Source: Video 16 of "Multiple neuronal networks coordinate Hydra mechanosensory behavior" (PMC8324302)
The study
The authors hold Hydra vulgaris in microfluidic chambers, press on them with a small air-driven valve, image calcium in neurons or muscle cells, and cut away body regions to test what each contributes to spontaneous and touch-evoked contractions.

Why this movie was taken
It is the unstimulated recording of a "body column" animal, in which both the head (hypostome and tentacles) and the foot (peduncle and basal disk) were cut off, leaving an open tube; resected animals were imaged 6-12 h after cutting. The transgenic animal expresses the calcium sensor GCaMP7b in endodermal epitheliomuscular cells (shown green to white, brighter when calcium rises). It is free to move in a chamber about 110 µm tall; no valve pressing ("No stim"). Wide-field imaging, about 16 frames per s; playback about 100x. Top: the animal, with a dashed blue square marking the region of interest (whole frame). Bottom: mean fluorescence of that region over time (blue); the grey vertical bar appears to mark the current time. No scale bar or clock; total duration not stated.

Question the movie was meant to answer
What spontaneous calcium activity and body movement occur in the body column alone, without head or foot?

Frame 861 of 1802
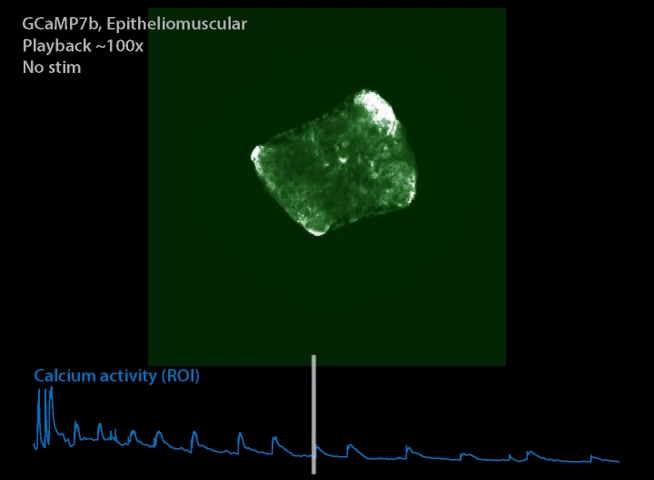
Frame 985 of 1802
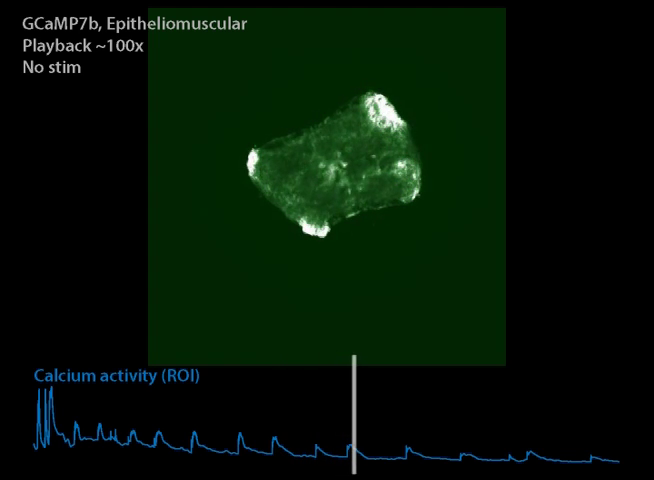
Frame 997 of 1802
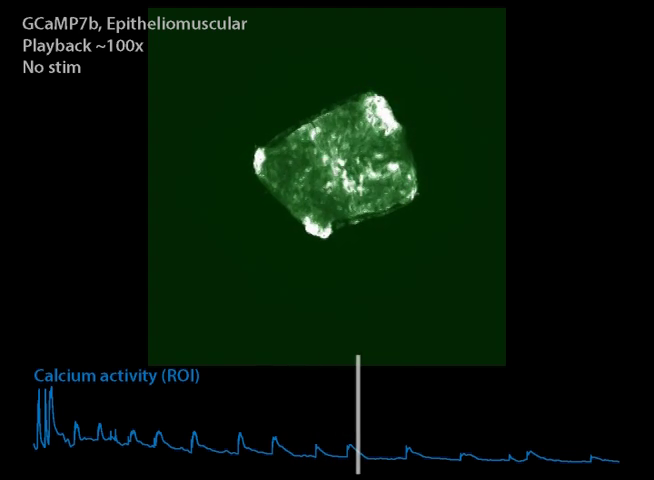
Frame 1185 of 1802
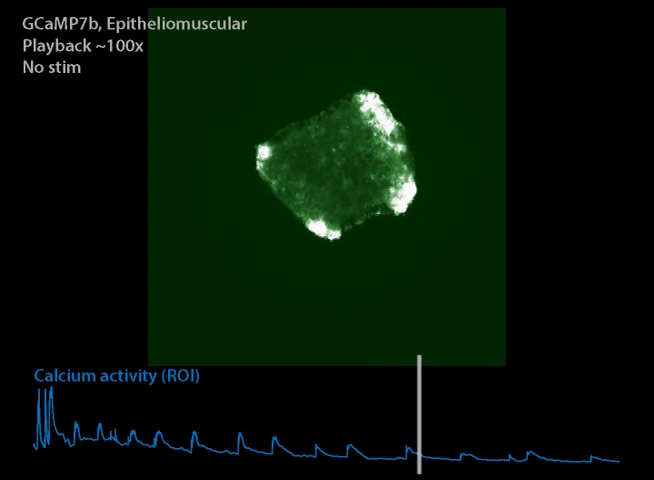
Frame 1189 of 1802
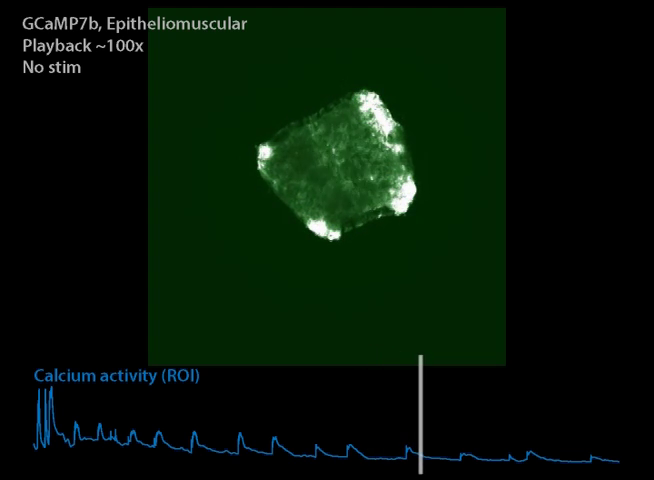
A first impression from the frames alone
Slow, sustained high-GCaMP knobs build at cut-end corners, independently of the contraction pulses, then ease. Seen: one blunt-end corner is intense by about 772, both corners of the opposite end become compact knobs by about 926, and the last corner does so by 1183. They stay near saturation for hundreds of frames while the mid-column flashes and clears, then break up from about 1253. Established: GCaMP reports calcium but also scales with tissue thickness and reporter amount. Inference: a second, far slower calcium programme may run at healing or remodelling margins alongside the motor pulses. It sits at the corners more than along the whole cut edge, so the sharp fold or its mechanical stress may matter. Thickened folds, stressed or dying cells, or endoderm exposed at the wound are rivals. The background does not mention this signal.

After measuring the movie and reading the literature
Cut Hydra tube's corners glow, likely from stress
In one headless, footless Hydra held flat under the microscope, all four corners brightened one after another in a calcium-sensor signal lasting tens of minutes and largely separate from the muscle pulses; bright spots that bleb or crumble in two other cut animals make local tissue stress more likely than a healing programme, though neither was tested directly.

The tests that would settle the cause, a calcium-insensitive colour, a death dye and optical sections, do not exist for this recording. What follows separates what is seen from what is guessed.

Seen: a piece of Hydra body column, cut at both ends and held flat, pulses with calcium. In this one animal 4 of 4 corners brighten, one after another, each within 2-6 minutes, stay bright for tens of minutes, then fade. At frames 1290-1440 corners measure 90-163 above background against 20-28 at mid-edges. Two of two brief pulses leave the corners unmoved. Against full independence, 3 of 4 corners brighten and recover during a long late burst, and one dims in an earlier burst.

The two presumed cut ends widen as the corners brighten, by about a third and a fifth, while one side shortens. That fits bending, stretch or bunching at the corners, but is a coincidence in one animal, not a cause. Thickening alone is less likely: contrast is 5.5-7.9 fold in display units, the rest does not dim in exchange, and pulses make the same column equally bright. Saturation prevents a true ratio.

Repeats: the four-corner pattern occurs in 0 of 5 other movies. A single related knob occurs in 2 of 5: a footless animal, where it becomes a hollow bleb, and a headless one, where it sits at the presumably uncut foot, turns granular and is surrounded by particles. Bisected, stimulated body-column and whole animals lack it. The relatives suggest tissue in trouble and are not tied to the cut.

I therefore favour local calcium overload in stressed endoderm, at about 50%. Bunched tissue gets 22%, a living tension-set or healing signal 18%, tonic contraction 8%. Against damage: nothing is shed here, the tube pulses to the end, and three knobs may still respond to a burst.

The source paper mentions stress on wounds and damaged animals, but neither its passages read nor Fig. 3 and supplements 1, 3, 4 and 5 report or plot this signal. The nearest paper opened, PMC11925399, shows strain and rupture focused at special sites in regenerating Hydra; PMC8049744 shows apoptosis at wounds. What remains new is a description in one animal. The printed trace does not follow this movie's brightness, a caution for reusing it.

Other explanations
(a) Folding, bunching or thickening of reporter-bearing endoderm, about 22%. For: knobs sit at the folds; ends widen and sides shorten as they form; wide-field light sums depth. Against: display contrast 5.5-7.9 fold in a roughly 110 um chamber, though display offset and saturation forbid a true ratio; pulses raise the core from about 20 to 220 at fixed reporter; rest of column does not dim. (b) Reversible tension-set or healing calcium signal in living tissue, about 18%. For: 4 of 4 corners, fades, little response to brief pulses, ends widening. Against: 0 of 5 other movies repeat it; a related knob is at a presumably uncut foot; wounds are said to close before 6-12 h. (c) Tonic contraction of endodermal muscle at the ends, about 8%: raised calcium would fit, but circular endodermal fibres should narrow the ends, which instead widen. (d) Display, focus or bleaching artefact, about 2%: corners and middle change independently in the same frames.

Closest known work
Nearest opened: PMC11925399 (passages) - Hydra fragments focus strain and rupture at actin-fibre foci, and all epithelial cells fire calcium action potentials. Same: mechanics concentrated at special sites of cut Hydra. Differs: transient, mainly ectodermal, and no lasting calcium knobs in the passages read; it cites Agam & Braun 2023 on calcium fluctuations, which I did not read. PMC8049744 (opened, passages): apoptosis at both amputation sites by 3 h; fixed-time stain, no calcium, earlier than 6-12 h. PMC8324302 (opened, passages): same recordings, stress caveat only. Search text only: PMC11740953 (compressed regenerating Hydra, fibre defects), PMC7452734 (muscle calcium and contraction bursts), PMC10620158 (ATP at Clytia wounds). Left as new: only the description, in one animal, of staggered, tens-of-minutes brightening at four corners.

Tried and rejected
One slow synchronous build: rejected. Driven by brief pulses: rejected for 2 of 2 pulses, but long bursts do alter corners. Uniform cut-edge glow: rejected for late frames; T-R edge partly bright earlier. Cut-specific: not upheld. Bulging: corner-centroid distance shows little; the first version of that test in a check used a mis-set origin and is discarded. Granularity index: equivocal. Printed trace: not usable here. That Videos 14 and 17 carry the same trace looks likely by eye and by overlap 0.46 versus 0.06-0.12 for other pairs, not proven. Ten-search limit; literature check not exhaustive.

